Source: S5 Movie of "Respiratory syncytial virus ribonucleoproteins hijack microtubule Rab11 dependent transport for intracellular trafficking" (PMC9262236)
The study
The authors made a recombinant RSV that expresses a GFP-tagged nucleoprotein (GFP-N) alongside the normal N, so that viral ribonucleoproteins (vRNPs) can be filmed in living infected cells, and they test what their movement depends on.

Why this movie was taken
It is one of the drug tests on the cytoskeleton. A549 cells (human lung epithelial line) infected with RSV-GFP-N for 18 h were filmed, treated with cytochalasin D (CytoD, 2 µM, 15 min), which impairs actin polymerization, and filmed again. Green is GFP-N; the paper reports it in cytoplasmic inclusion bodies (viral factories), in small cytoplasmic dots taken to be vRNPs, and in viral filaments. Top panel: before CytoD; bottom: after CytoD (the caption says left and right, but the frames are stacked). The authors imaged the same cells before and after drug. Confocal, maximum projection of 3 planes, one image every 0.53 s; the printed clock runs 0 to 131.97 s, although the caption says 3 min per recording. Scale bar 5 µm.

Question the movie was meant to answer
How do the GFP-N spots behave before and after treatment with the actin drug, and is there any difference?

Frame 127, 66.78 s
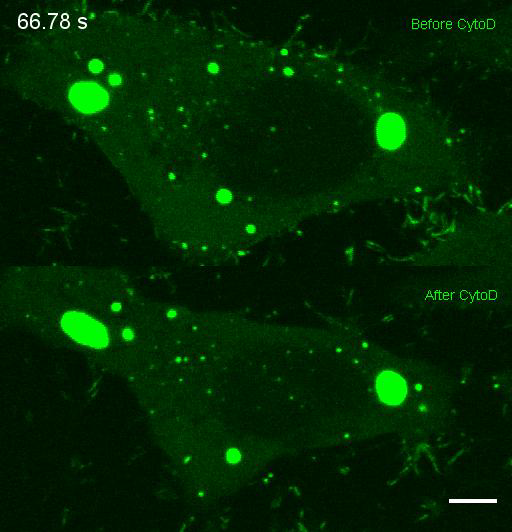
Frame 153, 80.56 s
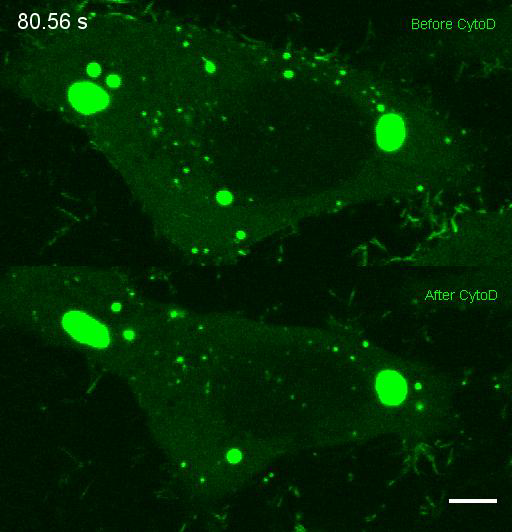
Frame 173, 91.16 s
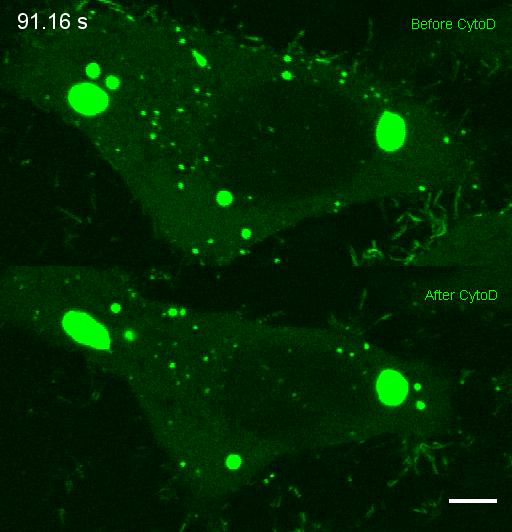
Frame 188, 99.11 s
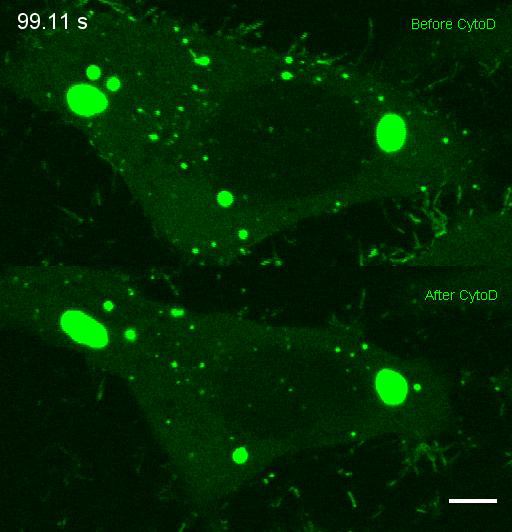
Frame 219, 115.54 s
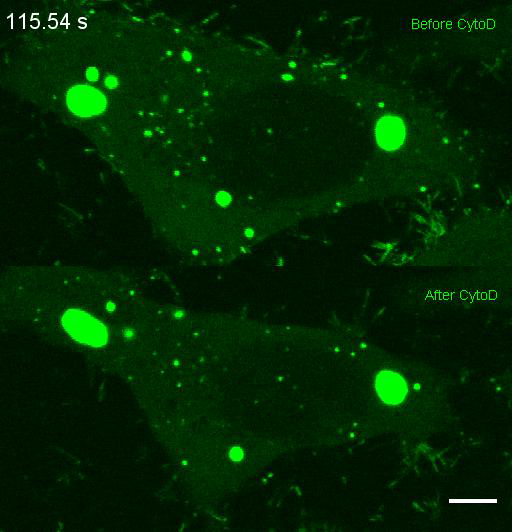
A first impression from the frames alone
A droplet keeps a tail for over 20 s, then collapses into the tail tip within about 2 s. Seen: the body grows a tail from about 75 s, becomes comet-shaped, edges away while the tip stays nearly put, then jumps about 1.2 µm to the tip and rounds up at 102-104 s. Established: liquid droplets without load round up by surface tension. Inference: the tail must be held by an anchor or sustained pull, because the same material relaxes quickly once it is free. The duration then measures how long the attachment lasts rather than how viscous the droplet is. This points to a long-lived grip on an inclusion body.

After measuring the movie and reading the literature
One virus droplet repeatedly stretches and rounds up
In one infected cell, one small droplet-like virus factory grew a tail three times; one tail shrank back within about two seconds, while the last lasted about 14 seconds before the body shifted towards where the tail had pointed and became round, which suggests, but does not prove, that something outside the droplet was pulling or holding it.

The test that would name the cause was not available: nothing marks microtubules, motors or membranes at this body, and nothing was cut. What follows rests on one body, in one cell, with three tail episodes.

RSV copies its genome in cytoplasmic inclusion bodies that behave like liquid droplets, so a free one should be round. In the untreated panel a small inclusion body of about 1.3 µm² does not stay round. It becomes a comet with an aspect ratio up to 2.9 and a tip up to 1.9 µm from its centre. Repeated frames and drift do not explain this.

The first description needs correction. There was not one tail for more than 20 s. A small tail nearly vanished; a second shrank back with a time constant near 1.6 s while the body stayed still; a third shape lasted about 14 s, including 5.3 s with tip and body almost still. The body then moved 1.2 µm in two seconds, but the tail had already shortened or bent, and the body ended roughly half a micrometre from the former tip. Rounding took until about 109 s. "Collapse into the tip" is therefore too simple.

Because the body can relax within seconds, its long, still, stretched shape is best explained by an outside pull or attachment. That is inference. Overlap with a separate rod, or squeezing by neighbours, remains possible; the drop in body radius seen with the tail largely persists after rounding, so it hardly helps.

Is the pull microtubule-linked? Tailed time was low in both nocodazole panels (0.010, 0.004) and higher in their comparison cells (0.122, 0.213). But an untreated cell in another movie scored only 0.019, this movie scored 0.041 before and 0.028 after cytochalasin D, nocodazole did not abolish scored episodes, thresholds differed between movies, and many hits were dots touching a body. The count does not establish a drug effect. By eye, sustained tapered bodies appear in two of five other movies; the full sequence appears in none of them.

The source paper describes vRNPs pulled by Rab11a structures, and the parts read do not describe tails on inclusion bodies. The nearest paper opened, on rabies Negri bodies, already reports reversible deformation, and RSV bodies are said to fuse and deform. What is left as new is the timing of these episodes: a lead, not a result.

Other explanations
A. A separate rod, vRNP or small touching body overlapping in the 3-plane projection: about 0.2. For: the side arm at f189-194, a fast streak at f159-164, touching dots behind many S4 hits, and a bent rod beside another body in this panel at f4-14. Against: the body itself becomes a wedge. The inscribed radius falls to about 5.0 px from 5.4-6.0, but stays at 5.0-5.4 px in most frames at f196-223 when the body is round again, so this measure is weak support.
B. Flow, squeezing or a physical barrier: about 0.15. For: reversible deformation at a barrier is reported for rabies bodies, and this body relocates. Against: tip and body are nearly still for 5.3 s. Neighbours' motion was judged by eye, not measured.
C. Gel-like or partly elastic droplet: about 0.07 alone. Against: relaxation in 1.6-3.1 s. Partial elasticity is not excluded.
D. Imaging artefact: about 0.03. Against: no duplicates, little drift, seen over tens of frames. Saturation affects sizes and flux.
E. Fission or ejection of material alongside the pull: possible, not established.

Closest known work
Nearest opened: PMC5498545 (passages by search words), rabies Negri bodies: liquid, fuse, reversibly deform at a physical barrier, eject vRNPs without microtubules and transport them with microtubules. Left as new: the timed tail episodes on one RSV body.
PMC7512546 (passages): RSV IBs are liquid-like; its introduction says measles, VSV, rabies and RSV IBs can fuse and deform. So deformation itself is not new.
PMC5601476 (passages): RSV IB substructure; no IB tails in the passages read.
PMC11125917 (passages), review: rotavirus viroplasm coalescence and perinuclear localization depend on microtubules. Different virus, no single tail event in the passages read.
PMC9262236 (source): pulling shown for vRNPs, not IBs.
PMC9106579 and PMC10088059 (abstract openings in search results only): microtubule adhesion to stress granules and ER contacts with RNP granules; not opened.

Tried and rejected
One tail for over 20 s: rejected, three episodes. Body landing on a continuously held tip: not supported; the tail shortened or bent first and the body ended about 0.5-0.8 µm away. A shared straight track with nearby dots: not supported, dots lie 0.07-1.35 µm off the axis. Automated score as proof of repetition: rejected for S4, many touching dots, and S1 is low without drug. Flux comparison for ib97 and ib115 failed, both settled on the same large body; ib283 also dropped in the last window. Rab11a at tails in S8: not testable from 8 frames. Literature searches on RSV or HMPV inclusion-body motors and coalescence gave no direct match, which does not show absence.

